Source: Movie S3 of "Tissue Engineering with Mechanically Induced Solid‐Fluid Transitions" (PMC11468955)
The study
The authors mold small tissues from a collagen type I gel whose surface is seeded with MDCK II cells (dog kidney epithelial line), and test ways of shaping, cutting and assembling them. They also built a robotic micromanipulator from piezoelectric actuators that takes interchangeable tools.

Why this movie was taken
It tests the robot on delicate tissues. It has two parts, both filmed in transmitted light, without fluorescent markers, on an inverted microscope (4x or 10x objective). In the first part the tool is a pair of microscissors (dark, 27 gauge) working on a tissue. In the second part the tool is a pair of microtweezers (25 gauge) and the task is to move a capsule-shaped tissue between wells. The label 'record' marks a run driven by the user; 'replay' labels mark runs driven by the computer from that recording. No drug treatment is mentioned. No clock or scale bar is visible in the frames supplied, and playback speed is not stated.

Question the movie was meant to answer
How does the robotic system perform when cutting and transporting microtissues, and how do replayed runs compare with the recorded one?

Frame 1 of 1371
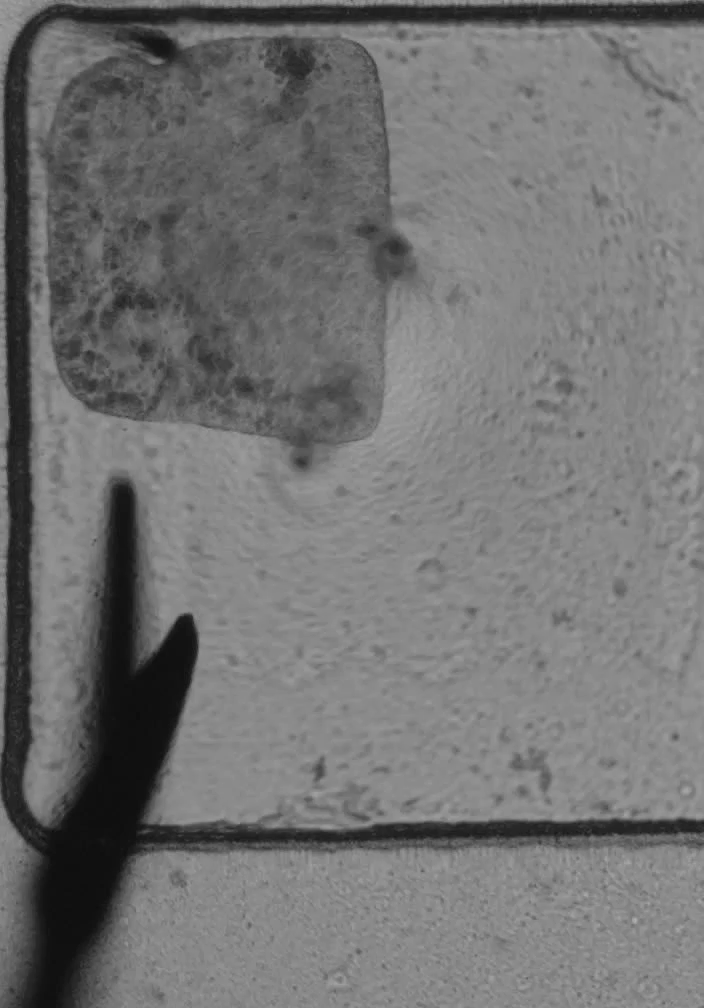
The tissue is a molded slab of collagen I gel with MDCK II cells on its surface, here lying whole in a walled well with the microscissors open just short of it. Each component has its own mechanical role. The collagen fibres form a soft, water-filled network that carries most of the load and sets the shape. The cells, in other MDCK cultures, join through E-cadherin and tight junctions into a polarised sheet whose actomyosin pulls on neighbours and matrix, which can compact a gel and round its corners.

The smooth, unbroken outline and rounded corners fit a gel wrapped in a continuous epithelium, although the mold alone could give that shape. Contrast comes only from absorption and scattering, so the dark, cobbled patches along one side and near the corners are probably crowded or piled-up cells, perhaps with some dying ones, while the more even centre is probably a thinner cell cover. Small dark knobs on two edges may be cell clumps or gel shreds.

The cut will test whether blades can part the fibres and cell sheet cleanly, or whether this compliant, apparently unanchored slab bends, slides or tears instead. Any prompt gaping would suggest stored tension. No cut is visible yet.

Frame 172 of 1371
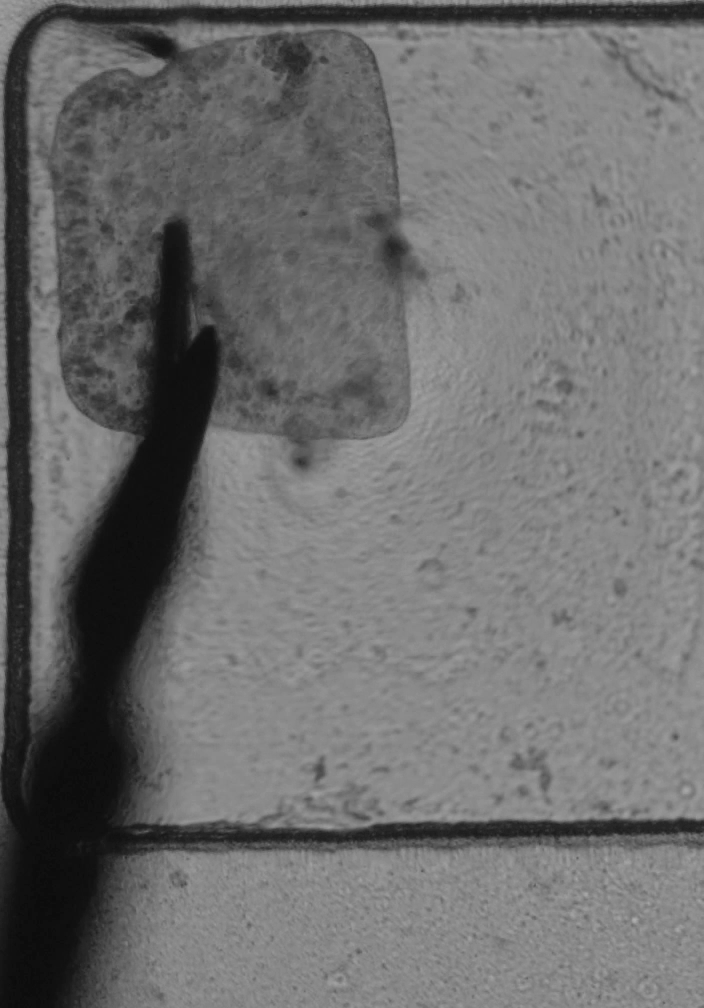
The scissors very probably make their first cut here, while the slab responds passively, as a soft elastic body. It stays put as the open blades first straddle its edge, so one blade probably slides over or under it with little drag. Deeper insertion then pushes it toward the far wall, and its near half blurs, probably because the blade tilts or lifts it.

As the blades close fully, the near edge becomes stepped, with the tissue on the side-wall side sitting further in than its neighbour. This suggests that the collagen network and cell cover have been parted between them, although the blades hide the line and pinching could bend the edge similarly. The blades then reopen, and the slab sharpens and relaxes away from the far wall, turned a few degrees. A thin bright sliver between the blades could be the new slit, or only edge optics. The opposite edge is now dented beside a fixed dark strand, which probably obstructed it.

Even at the marked 5x playback, active cell contraction is an unlikely cause, because every movement follows the blades. No gaping can be judged yet, so stored tension remains untested.

The knob beside the near edge did not follow the tissue, so it is more likely debris or a clump on the well floor than part of the slab.

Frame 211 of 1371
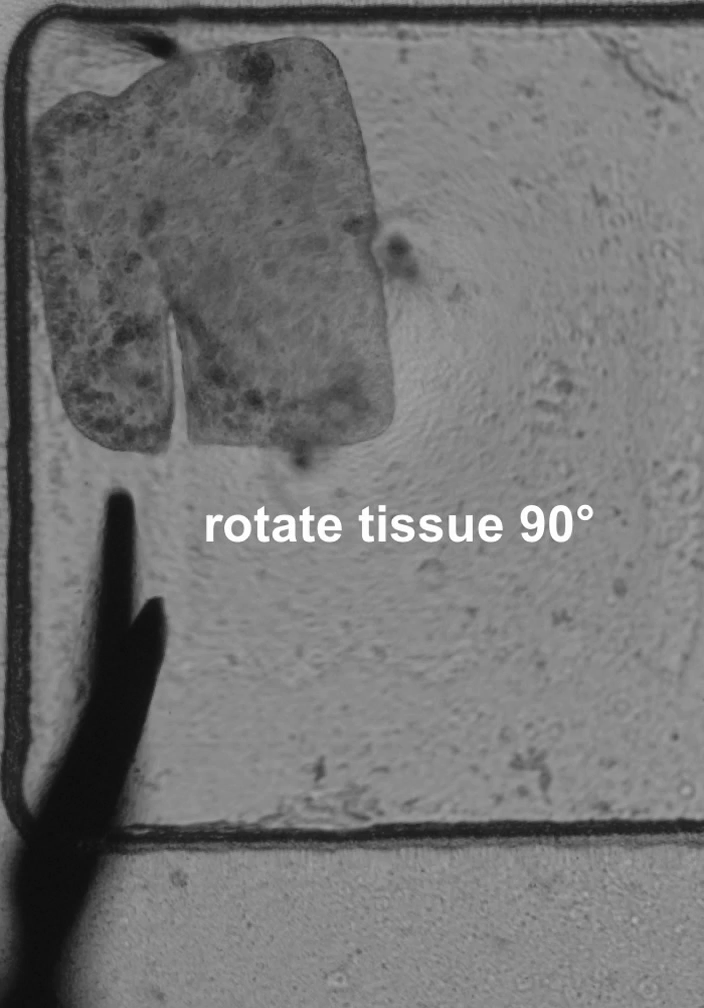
The slab has been cut: the scissors have parted the collagen and its cell cover, leaving a slit from the near edge about a third of the way across. This confirms that the earlier bright sliver was the opening cut. The lips are fairly straight and both flaps stay attached beyond the slit, so the fibre network was severed locally without the tissue shredding. A dark line running on past the tip could be a closed extension of the cut or a crease pressed in by the blade.

The slit gapes only as a narrow wedge and does not widen once the blades leave; its mouth narrows very slightly instead. That argues against large stored tension, although contact with the well wall could hold the flaps together, and blade wedging alone could have opened it. The final stretch looks like a held image, so it cannot test slow recoil.

As the blades withdraw, the slab drifts and turns toward the wall, leaving its side knob behind, so this too is probably mostly debris. The dent in the far edge persists although a gap now separates it from the strand, so continuing contact does not hold it; it may be a slow-recovering deformation of the gel or a molded feature.

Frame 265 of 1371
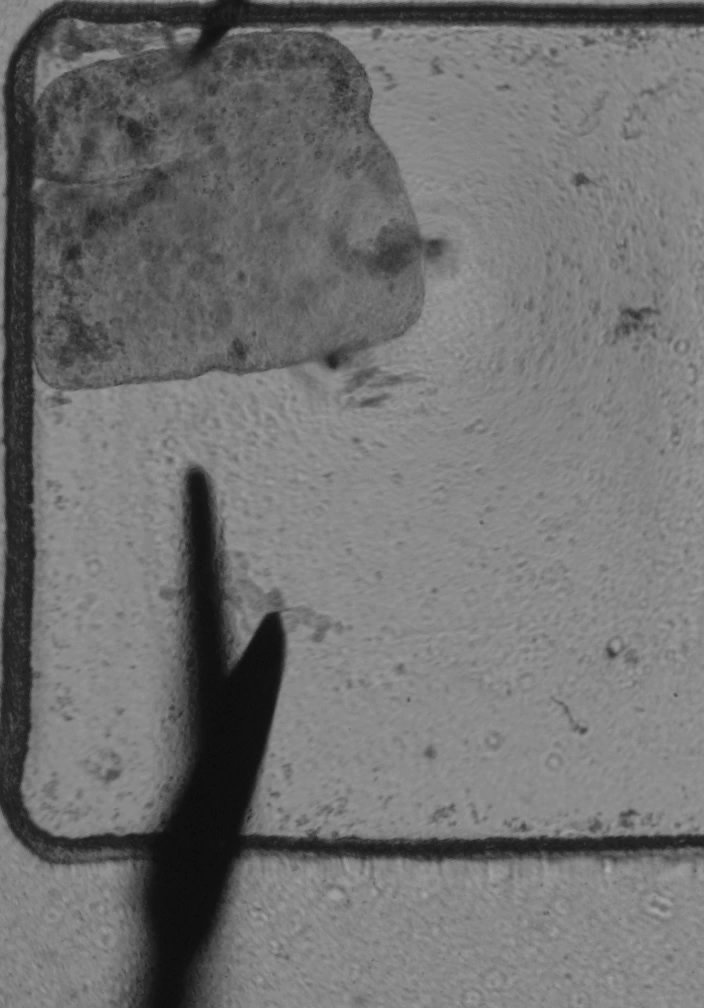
The cut slab has come through handling as one piece. After a held image captioned as a 90° rotation, it reappears turned about a quarter turn clockwise, with the slit now opening toward the side wall and an uncut edge facing the scissors. Its dark cell patch, notch and a small nub on its edge have all turned with it. The turn itself is not shown, so its forces and duration are unknown.

The slit has narrowed to a thin seam, its lips pressed together beside the wall. The compliant collagen flaps have probably swung back into contact, so the earlier gape was not a fixed opening held by strong tension. The seam remains visible, and contact alone cannot show that the epithelium has rejoined.

The floor around the slab is not recognisably the same as before: its specks differ and the dark knobs lie in different places. The slab may rest in another well or on another part of the floor, or loose material may have been moved, so the knobs cannot serve as landmarks across the handling. The ragged pale scraps nearby could be detached cells or gel, but need not have come from this turn. The blades shift sideways but have not yet touched the slab.

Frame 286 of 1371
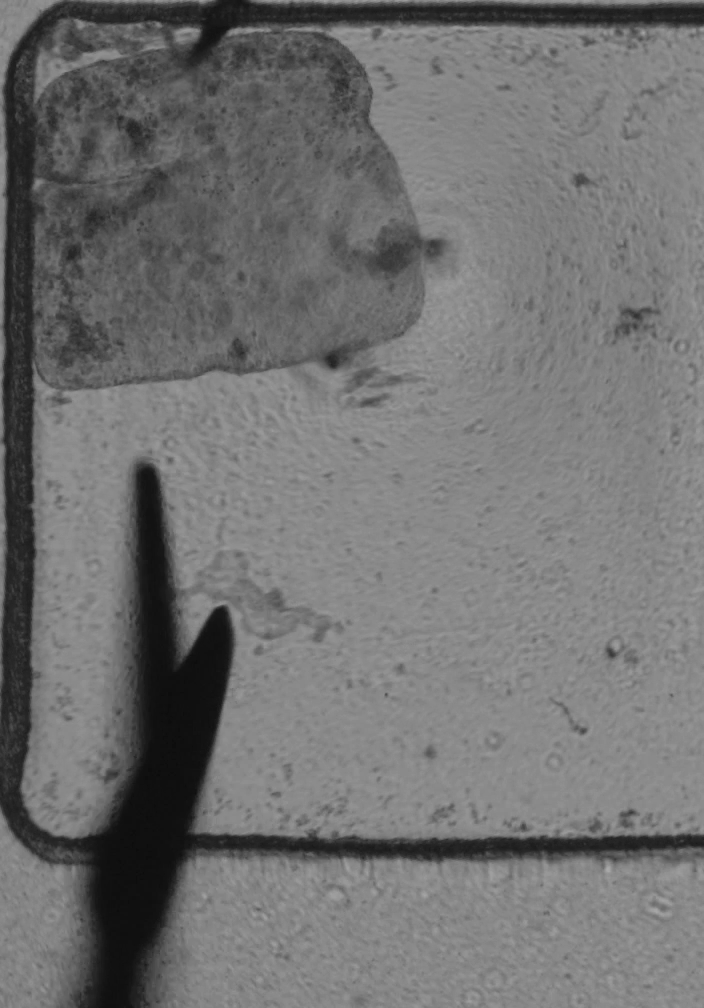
The slab stays mechanically at rest while the scissors line up beside it: its outline, the closed slit and the dark cell patches do not visibly change. The blades sweep away from the side wall, then back past their starting point toward it, without touching the tissue. Fluid stirred by this movement is therefore too weak to shift the slab, which is probably also steadied by contact with the wall, the strand and perhaps the knobs. The lips of the slit stay together, so no delayed recoil shows over this short interval, though the wall could be holding them closed and this says nothing about whether the epithelium has healed.

The pale, translucent scrap also keeps its place and shape as the blades pass across it. It probably sticks to the well floor beneath them. Its branched, filmy form would suit a strip of shed cell sheet or thin gel, but the frames do not show where it came from.

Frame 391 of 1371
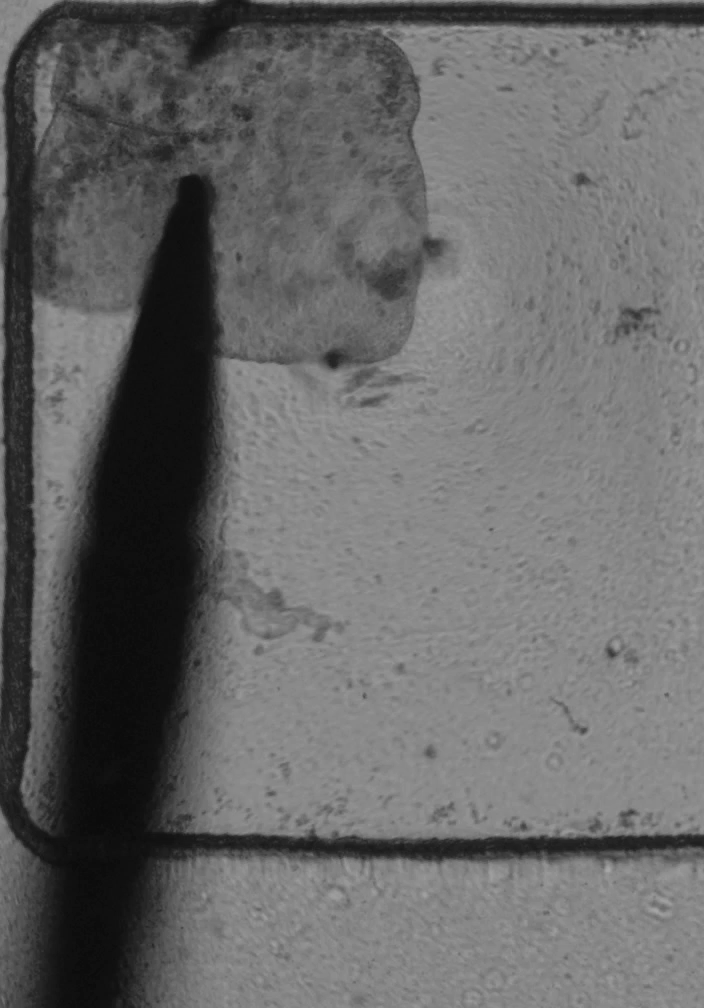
The slab yields as a hinged soft body, then takes what is probably a second cut, roughly at right angles to the first. It does not move as the open blades first reach over its edge, but deeper insertion drives it into the far wall. The flap beyond the old slit bunches up and its seam bows, so the severed collagen there bends more easily than the intact network. The half of the slab nearer the scissors blurs meanwhile, most strongly beside the side wall, while the flap beyond the seam stays sharp; the blade probably tilts or lifts the tissue it engages.

As the blades close, the main slab swings back into focus, turned slightly clockwise, but the part beside the wall stays blurred and is probably still raised. The near edge becomes stepped, with the wall-side tissue moving inward while its neighbour moves outward past the blades. This suggests the two sides have been severed and sheared apart, although the blades hide the cut and pinching could bend the edge similarly. If the cuts meet, a corner piece would come free; none has separated yet.

The knobs stay put through all this, so they are not part of the moving tissue.

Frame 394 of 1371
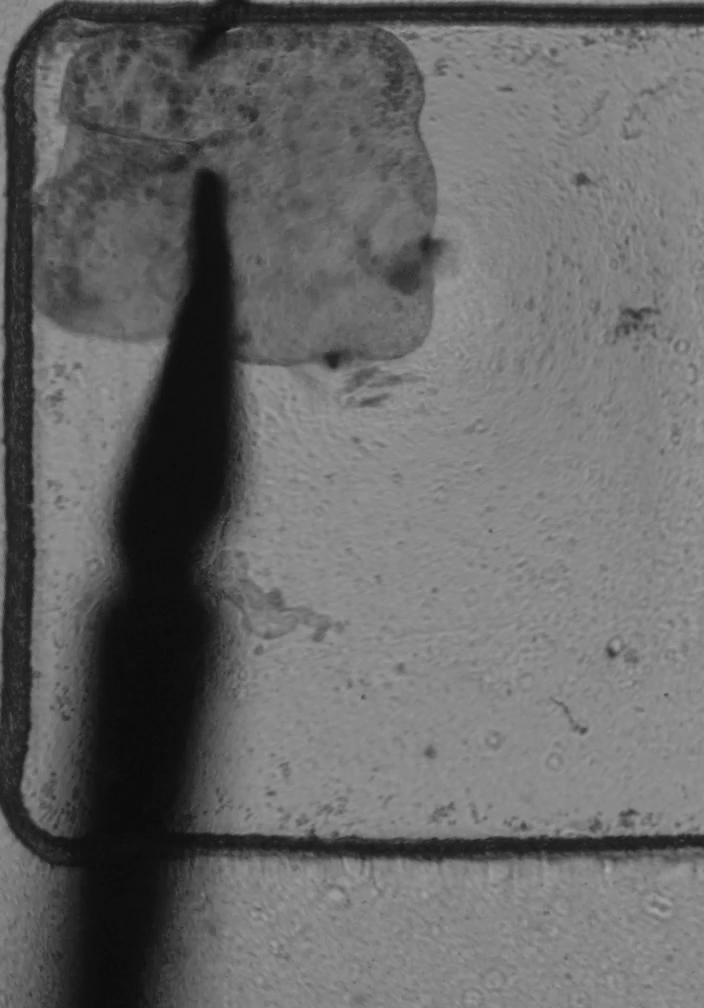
The collagen flap beside the wall springs back as the fully closed scissors begin to part and shift away from the wall. Over these few frames its near edge moves back toward the scissors' shaft and its outer corner fills out against the wall, roughly halving the step, while the near edge of the main slab barely moves. This unequal recovery fits a severed or weakly hinged flap relaxing elastically as the squeeze eases, far too fast for cell-driven remodelling. Some of the earlier step was therefore probably blade compression rather than permanent shear.

The old seam straightens, and its outer lips slide out of line, so no strong epithelial bond appears to hold them. The blade tip lies close to the seam's inner end, but it hides whether the cuts meet. A corner piece may be nearly free, though none has separated.

The main slab shifts slightly away from the wall, carrying its dark patch with it, while its edge overlaps the stationary side knob without visibly denting. That knob therefore probably lies at another height and does not act as a stop.

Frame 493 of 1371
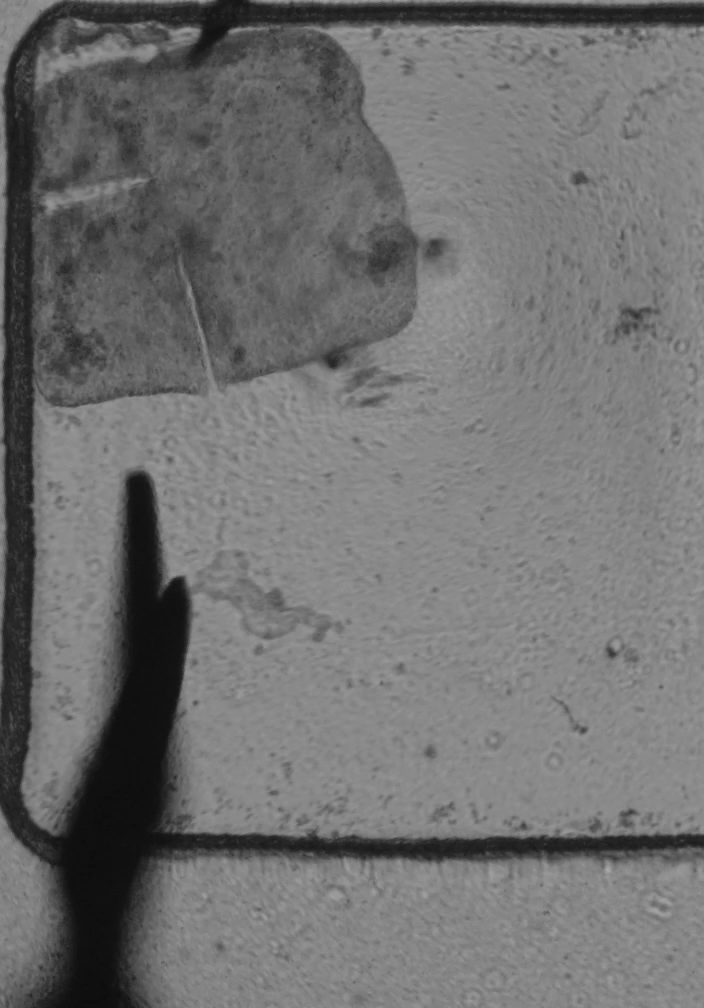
The slab now carries two separate cuts, and a bridge of uncut collagen between their inner ends still holds the corner piece. As the scissors reopen and back out, they expose a straight, narrow slit running in from the near edge, confirming the second cut. It stops short of the old slit, so the corner was less nearly free than I suggested earlier.

The withdrawing blades probably drag on the flap: its near edge follows them, and the slab swings counterclockwise away from the far wall. Meanwhile the old seam opens into a ragged-edged gap, which is strong evidence that its lips had not rejoined. The bridge probably acts as a flexible hinge.

Both slits then stay open without visible widening or closing once the blades are clear. Wall contact probably holds the flap in its new position, so the gaps need not reflect cell contraction or released tension. The shred left in the well corner is loose film of unknown origin.

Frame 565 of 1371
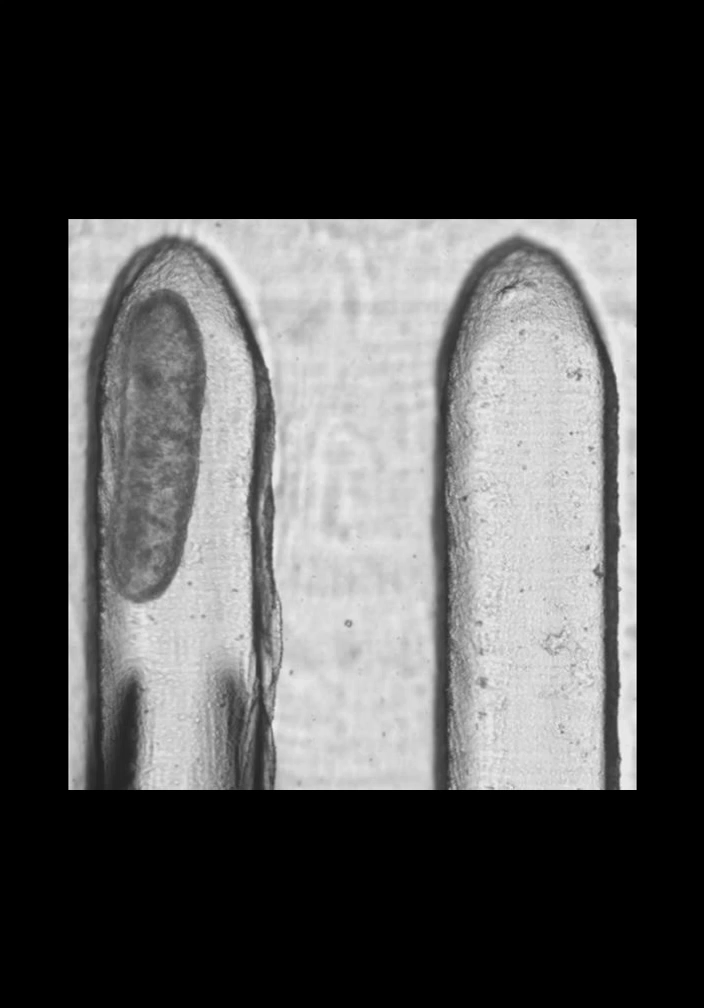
The movie now turns to a different tissue: an intact capsule of collagen gel with MDCK cells on its surface, lying at rest in one of two narrow wells before transport. It lies slightly tilted against one side wall and leaves much of the well empty, so it is probably loose, although a still view cannot rule out sticking. If it was molded in a well this size, cell traction may have compacted it, but its original size is not shown.

The smooth, rounded outline with a thin dark rim fits a continuous epithelium seen edge-on around the gel, while the mottled interior probably reflects uneven cell density on the overlying and underlying surfaces. No tears or shed cells are evident.

The open tweezer tips have entered the same well but have not reached the tissue; their blur suggests they sit above its plane. Gripping will test whether the soft gel and its cell layer can bear sideways compression and then release cleanly into the empty well.

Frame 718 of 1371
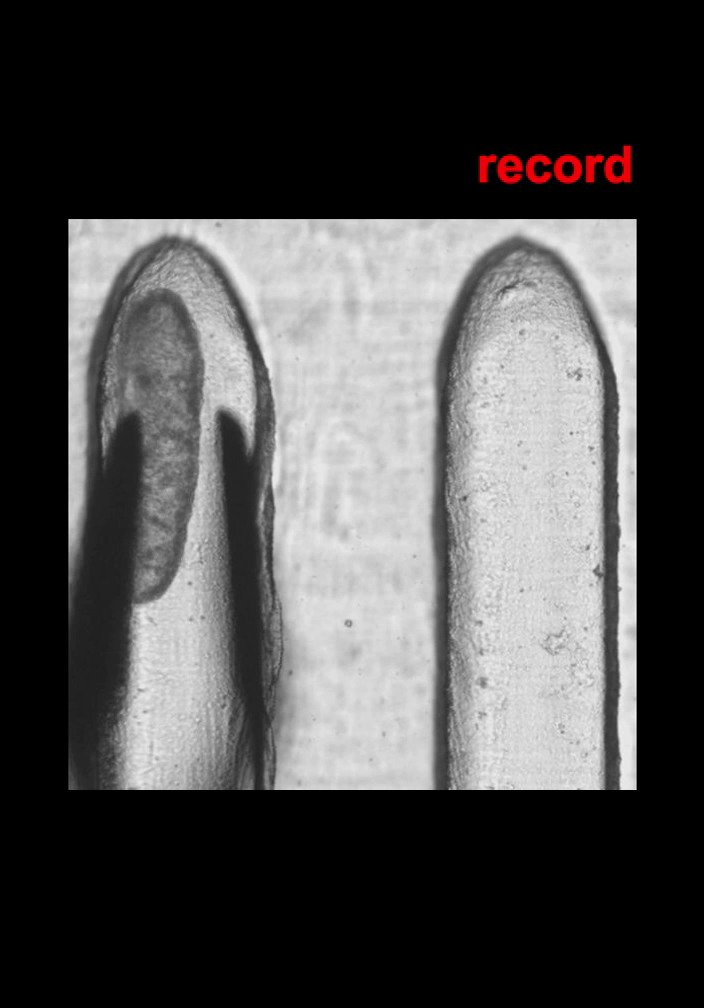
The capsule stays essentially passive as the tweezers move around it, and it is not yet gripped. Its free end and far flank barely shift while the open jaws slide along both sides to roughly mid-length, so neither the tool nor the fluid it displaces moves it appreciably. The long stillness beforehand looks like a held image, so it says nothing about tissue stability.

One jaw now hides the flank nearest the wall, while a clear gap separates the other jaw from the opposite flank. The hidden flank has not pushed the whole capsule sideways, so the jaw probably overlies its curved edge, or the soft collagen there is indented locally; the overlap hides which. Slight softening of detail near the closed end of the well could mean a small tilt, but is weak evidence.

The visible epithelial rim remains smooth, without tearing or shedding. At the marked 10x playback, the interval is too brief to expect cell-driven remodelling. Bearing a squeeze is still untested.

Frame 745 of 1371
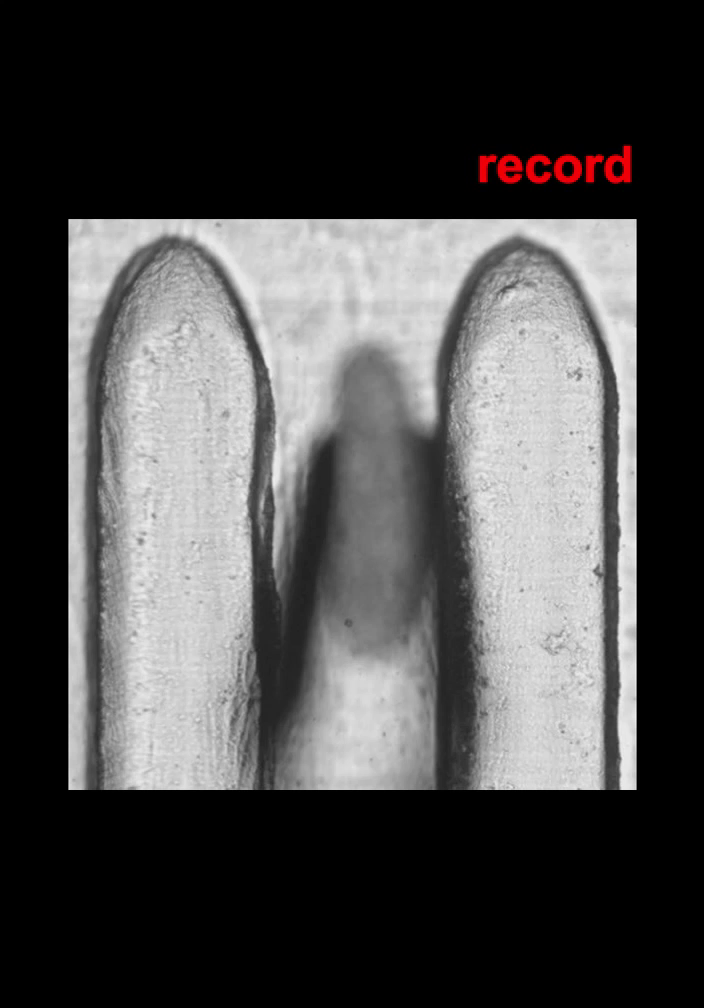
The capsule now bears a real squeeze: the tweezers grip it, lift it out and carry it over the wall between the wells. The jaws first open wide and uncover the flank they had hidden, which is smooth and still in place. This favours the jaw having overlapped it, although a dent that sprang back is possible. When the jaws close, the capsule swings upright to the well's midline without folding, so the collagen network is stiff enough to turn as one body. It comes away readily and leaves no obvious shreds behind, which suggests little or no adhesion of its cells to the well.

Both ends stay in line with the gripped middle during transport, so the gel supports its own overhang, probably helped by buoyancy if still immersed. The free end now looks narrower, perhaps from squeezing or tilt. The blur comes from lifting above focus and hides the cells, so damage to the epithelium cannot yet be judged.

